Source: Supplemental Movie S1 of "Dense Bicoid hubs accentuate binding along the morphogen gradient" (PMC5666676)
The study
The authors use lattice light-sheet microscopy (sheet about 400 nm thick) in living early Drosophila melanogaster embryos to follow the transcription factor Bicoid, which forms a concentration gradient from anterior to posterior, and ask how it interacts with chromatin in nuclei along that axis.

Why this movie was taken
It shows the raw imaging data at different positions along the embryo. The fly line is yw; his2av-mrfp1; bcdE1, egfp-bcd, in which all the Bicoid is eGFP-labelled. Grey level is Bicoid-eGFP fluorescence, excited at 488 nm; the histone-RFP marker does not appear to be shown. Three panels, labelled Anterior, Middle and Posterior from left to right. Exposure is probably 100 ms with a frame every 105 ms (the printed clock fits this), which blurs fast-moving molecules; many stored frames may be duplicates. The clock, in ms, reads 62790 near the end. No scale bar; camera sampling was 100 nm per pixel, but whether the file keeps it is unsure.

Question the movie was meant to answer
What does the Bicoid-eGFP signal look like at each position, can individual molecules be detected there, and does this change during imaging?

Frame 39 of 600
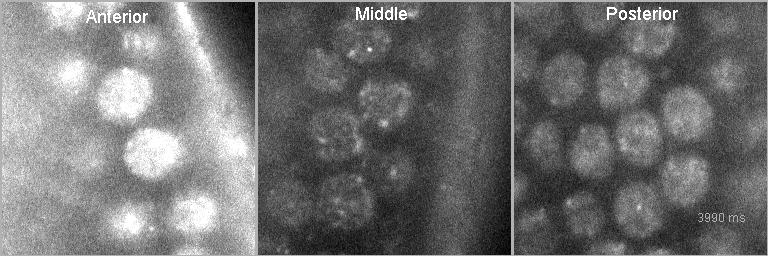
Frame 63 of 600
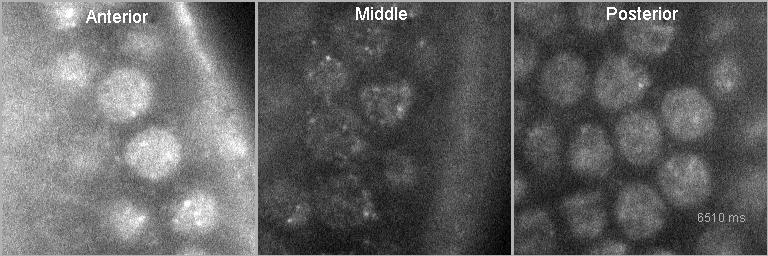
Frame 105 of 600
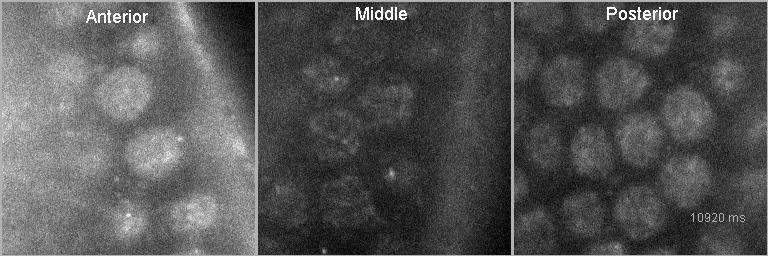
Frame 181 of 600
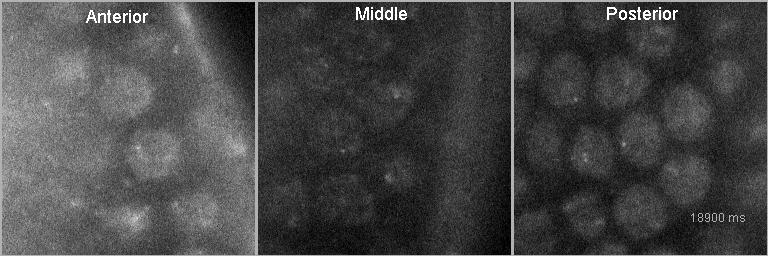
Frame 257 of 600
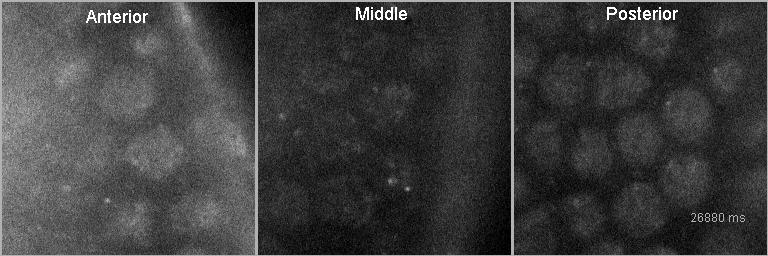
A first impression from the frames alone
One rim site in a mid-embryo nucleus keeps lighting up for the whole minute while the points around it vanish. Seen in frames: signal returns at nearly the same place in sampled frames including 39, 103, 333, 359, 393, 411, 428, 445, 485, 513 and 547, long after the nucleus has faded. The notes record occupancy in almost half of the frames at 35-43 s, against about 1% at a typical place in that nucleus, in short bursts with gaps. Established: Bicoid forms local enrichments, and its individual contacts are brief. Inference: lifetime at the level of the place (a minute) is far longer than that of the molecules (tenths of a second), so something fixed in the chromatin appears to hold a hub that successive molecules visit. The rim position is unexplained; it could be a target locus, peripheral chromatin or a particle beside the envelope.

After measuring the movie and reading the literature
A lasting Bicoid patch at a nucleus's edge
In one mid-embryo fly nucleus, a patch about a micrometre wide at the rim stays brighter in Bicoid signal for a whole minute, glowing steadily rather than switching on and off, and it resembles clusters the authors already plotted.

Three decisive tests cannot be run on this movie: an embryo without eGFP, a histone or gene marker, and a Bicoid that cannot bind DNA. So what follows establishes a place and its duration, not its cause.

Bicoid molecules touch chromatin for tenths of a second to about a second, yet the first reader saw one rim site in a mid-embryo nucleus return for a minute. The place is real, in 1 site of 1 nucleus. It is present in all 10 averaged windows from the first second. Followed as it drifts, it exceeds all 31 control places each time, and 114 late spot detections fall there against a control maximum of 18. Following a local maximum favours the site. Held at a fixed place chosen early, it is the brightest in 4 of 5 late windows and is beaten by 9 of 219 controls in the last.

It does not flicker as described. Its area average is above background in 68-99% of frames in windows after 225, and its fast fluctuations match those of controls. The reported half-time occupancy reappears only with a spot detector working at threshold. The patch is 11-13 pixels wide, about 1.1-1.3 micrometres, with 5-9 times the area of a point spot, which excludes a single blinking molecule.

Is it special? Under the strict fixed-place test none of 7 Middle nuclei, including this one, passes all five windows; 4 of 11 Posterior nuclei do, at places inside the nucleus rather than on the rim. Lasting bright places are therefore not unique to this site, and no rim rule follows.

The best reading is a Bicoid hub whose molecules exchange (about 60%, inferred). The excess falls with bleaching and then holds a plateau. But a focus change could cause the late rise, the site drifts 1.3-2.5 pixels beyond its nucleus, and a particle beside the envelope (about 17%) or a peripheral chromatin domain (about 15%) remains possible.

The paper already holds this idea. It reports high time-averaged occupancy at specific sites despite brief binding, draws repeated visits in Fig. 4, and plots a dense rim cluster in its Middle example. Movie S4 shows such a cluster still growing after 30 s; S2 and S3 were uninformative. It gives no lifetime per place. PMC11691696 measured recurrent Bicoid clusters over 30 s, absent with NLS-GFP. What is left is one large, long-lived patch in one nucleus: worth a control, not a finding.

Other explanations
(1) Single blinking emitter, under 2%: against it, 11-13 px width and no off state. (2) Autofluorescent or aggregated particle beside the envelope, about 17%: the plateau, rim place and extra drift fit; the fall from 42 to 13 levels argues against a non-bleaching particle; untested without an eGFP-free embryo. The authors' loss of clustering in zld- embryos (Fig. 3C, S11) argues against eGFP aggregation in general, but not for this site. (3) Peripheral chromatin domain, such as clustered heterochromatin, retaining Bicoid, about 15%: no histone channel is shown. Brightest late places point in scattered directions in 6 of 6 segmented Middle objects (104, 43, 43, 152, -11, -106 degrees), so a common polarised arrangement is not supported. (4) Focus change or out-of-focus light as full cause, about 6%; it may well contribute to the 35-42 s hump. (5) Uneven illumination or frame repeats: rejected.

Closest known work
PMC5666676 (source, opened): same data and the same idea, brief binding in lasting clusters; lacks a lifetime per place. Nearest outside: PMC11691696 (opened, passages): Bcd-GFP maxima return to confinement areas of radius 370 nm over 30 s, on 2.4 s and off 1.6 s, detected 58% of the time, absent with NLS-GFP. Same: recurrent occupancy of a place. Differs: clusters about 400 nm, 30 s window. PMC6307861 (opened, passages): Bcd hubs are dynamic and less persistent than Zelda hubs; differs in stressing short life. PMC12026892 (opened, passages): Dorsal, not Bicoid; contacts at target genes last minutes. What is left as new: only the size (over 1 um) and a minute's duration at one site in one nucleus. Abstracts only: PMC11042322, PMC10942473.

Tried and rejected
Earlier wording that 3 neighbouring nuclei share equally fixed patches: their local excess stays positive (5-13 levels in the last window), but as the top place in their nucleus they hold in only 1 of 5 (upper right), 4 of 5 (small lower) and 1 of 5 (lower left) late windows, so narrowed. Burst/gap statistics: hits at threshold, cannot separate models. Common side of brightest patch: no. S2 and S3 map correlations 0.68-0.92: dominated by edge and outline. S4-to-S1 matching: indecisive. Failed scripts: checks (no output), replaced by 33 and 39-40.

